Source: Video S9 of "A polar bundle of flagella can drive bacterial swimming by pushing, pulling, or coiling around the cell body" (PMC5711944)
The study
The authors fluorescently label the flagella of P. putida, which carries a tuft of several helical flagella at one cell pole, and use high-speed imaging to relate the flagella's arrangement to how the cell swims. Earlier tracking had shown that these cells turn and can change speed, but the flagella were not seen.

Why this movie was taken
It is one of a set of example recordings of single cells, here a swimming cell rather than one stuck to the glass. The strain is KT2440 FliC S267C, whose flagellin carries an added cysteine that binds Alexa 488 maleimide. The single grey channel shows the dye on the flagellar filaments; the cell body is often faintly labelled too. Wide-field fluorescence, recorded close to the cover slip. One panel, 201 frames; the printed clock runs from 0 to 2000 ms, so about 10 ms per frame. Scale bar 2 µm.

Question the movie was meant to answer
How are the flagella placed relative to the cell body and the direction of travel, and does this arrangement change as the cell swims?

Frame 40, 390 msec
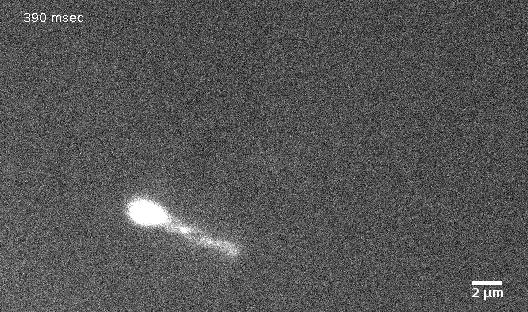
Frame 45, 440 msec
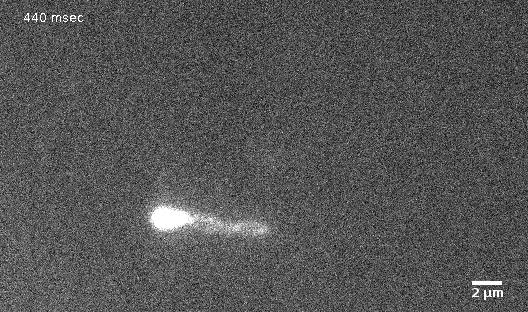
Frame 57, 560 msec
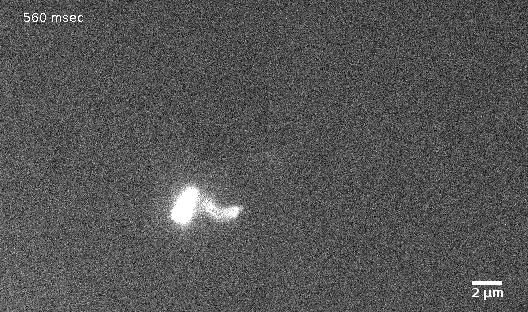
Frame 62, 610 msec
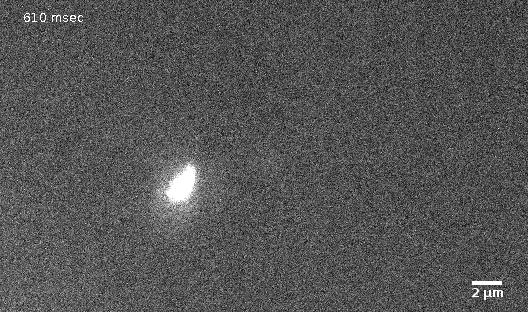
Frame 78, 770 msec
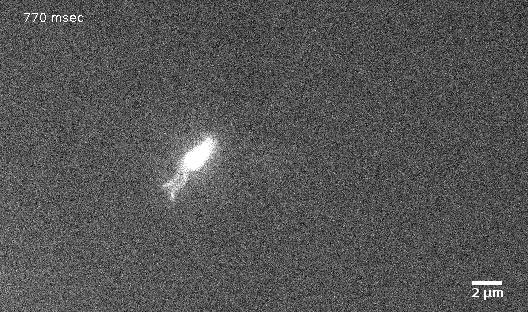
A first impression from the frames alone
Direct switch from pulling to a probably wrapped tuft, with the same pole leading before and after. Seen: about 5 µm of filament extends ahead of the body up to 510 ms. The body then stalls and turns steeply. At 560 ms a short bent tuft leaves near the pole that was in front, and by 680-740 ms filaments project only behind the other pole while the formerly leading pole still leads. Established: the tuft is polar, and pushing would need its root at the rear. Inference: the tuft folded back over the body without a pole swap. This would be a turn of roughly 70-90 degrees that is neither a reversal nor a pause followed by the old heading. Tracking without visible flagella would record only a pause, a sharp turn and a slower run. The hidden step is 580-600 ms, when no filament is resolved.

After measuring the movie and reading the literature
Pulling tuft folds back; cell turns sharply
A swimming bacterium pulled by its tuft of flagella stalls, swings its body by about 55-85 degrees as the tuft folds back, and swims on more slowly with the same end in front, which is what the source paper's own Figure 3 shows for this very movie.

What cannot be tested comes first. The body is saturated, so filament lying on it is invisible, and no filament is resolved at 580-590 ms. The fold in this cell is therefore inferred, and so is its cause.

What is seen is one event in one cell. The cell swims as a puller at about 27 µm/s, with about 5.6 µm of filament ahead. It stalls at 3 µm/s around 460-530 ms while the bundle opens into loops. Over the next 50 ms the tuft bends hard at the leading pole and the body swings from near horizontal to almost vertical. Filament then shows only behind the other pole, about 2.5 µm of it, and the cell moves on at 15-20 µm/s.

The decisive test is whether the poles were exchanged. Linking the same pole costs at most 1.8 µm per frame; a swap would cost at least 4.1 µm, and the body never shortens as an end-on flip would require. Twelve of 12 settings at threshold 215 or above agree. Four of 4 at 190 gave the opposite pole, because those masks absorb the bright tuft at frame 57 and become round at 58. The same pole leads before and after. Together with the shortened visible filament, and the stuck cell of S10 and Fig. S2, where bend, fold and wrap are all visible, pull-to-wrap is the best reading. Speed alone would not decide, since the modes overlap in Fig. S1.

The turn is about 55° by body axis, 86° at its peak, and about 85° by path. The wrapped run then curves back to within 30-40° of the pulling course, which the first reader did not note.

The source paper contains this: Figure 3 is this movie, with the bent path and the root at the leading pole, and the text says that the flagellated pole leads in both modes. Only the angle is unreported. The text calls such turns small and centred on zero. In 2 of 2 free events examined, the axis swings about 55° (S9) and 85° (S11), in opposite senses. Against a conflict, both cells end within about 30-50° of their earlier course, so the paper's statement may hold between runs. The stall and the glass could also contribute to the swing. Simulations already make this angle depend on flagellar phase and give large turns after pauses. What is left is a measurement of two events, and a distribution would be needed.

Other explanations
1. Pull-to-push with a hidden pole swap: 3%. For: 4 of 4 threshold-190 settings track it that way, and 15-20 µm/s lies within the pusher range of Fig. S1. Against: those masks merge body and tuft; 12 of 12 at 215 or above keep the pole; filament behind is 2.5, not 5.6 µm; in S8 the axis is kept and the heading reverses.
2. Tuft trailing loosely beside a drifting body: 2%. Against: steady 15-20 µm/s for over 0.5 s.
3. Projection changes the angle: likely in part, since the cell enters and leaves the focal plane. It does not remove pole continuity. Cannot be tested in one plane.
4. The turn comes from the stall or the nearby glass rather than from wrapping: about 25%. For: the cell stalls about 70 ms first, and S11 also nearly stops before its event (0.09 px per frame). Against: the swing coincides with the bundle bend, and S11 turns the other way. Cannot be separated here.

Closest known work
PMC5711944 (source, opened): same movie, event and pole identity; gives no size for the turn and calls such turns small on average.
PMC13507449 (opened, passages): simulated P. putida; initial flagellar phase critically sets the pull-to-wrap turning angle and buckling turns the body. Simulated and under shear, not measured with visible flagella.
PMC9021275 (opened, passages): simulated pull-pause-wrapping turn angles peak at 135-140°; larger than the angles here.
PMC9765564, PMC12205082 (opened, passages): three modes in P. putida; no pull-to-wrap angle in the passages read.
PMC6158295 (abstract only): extended-to-wrapped changes in Helicobacter suis.
Left as new: only the measured angles of two events.

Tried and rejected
Low-threshold masks (180-190) merge tuft or halo with the body at frames 57-58; they gave the opposite pole in 4 of 4 settings at 190 and split answers after skipping frame 58; rejected because of the merged area, and reported. Brightest-pixel tracking in S11 jumped between cell ends; replaced by local moments. S11 path after wrapping is slow (0.08-0.40 px per frame), so its headings are weak; its clock was not read, so no time is given for its swing. Axis alternation of up to about 30° after the turn (94% sign alternation), perhaps body wobble at the frame rate, adds error to single-frame angles; not pursued. Filament on the saturated body cannot be recovered. S13 not opened. Six searches returned no measured pull-to-wrap angle with visible flagella.

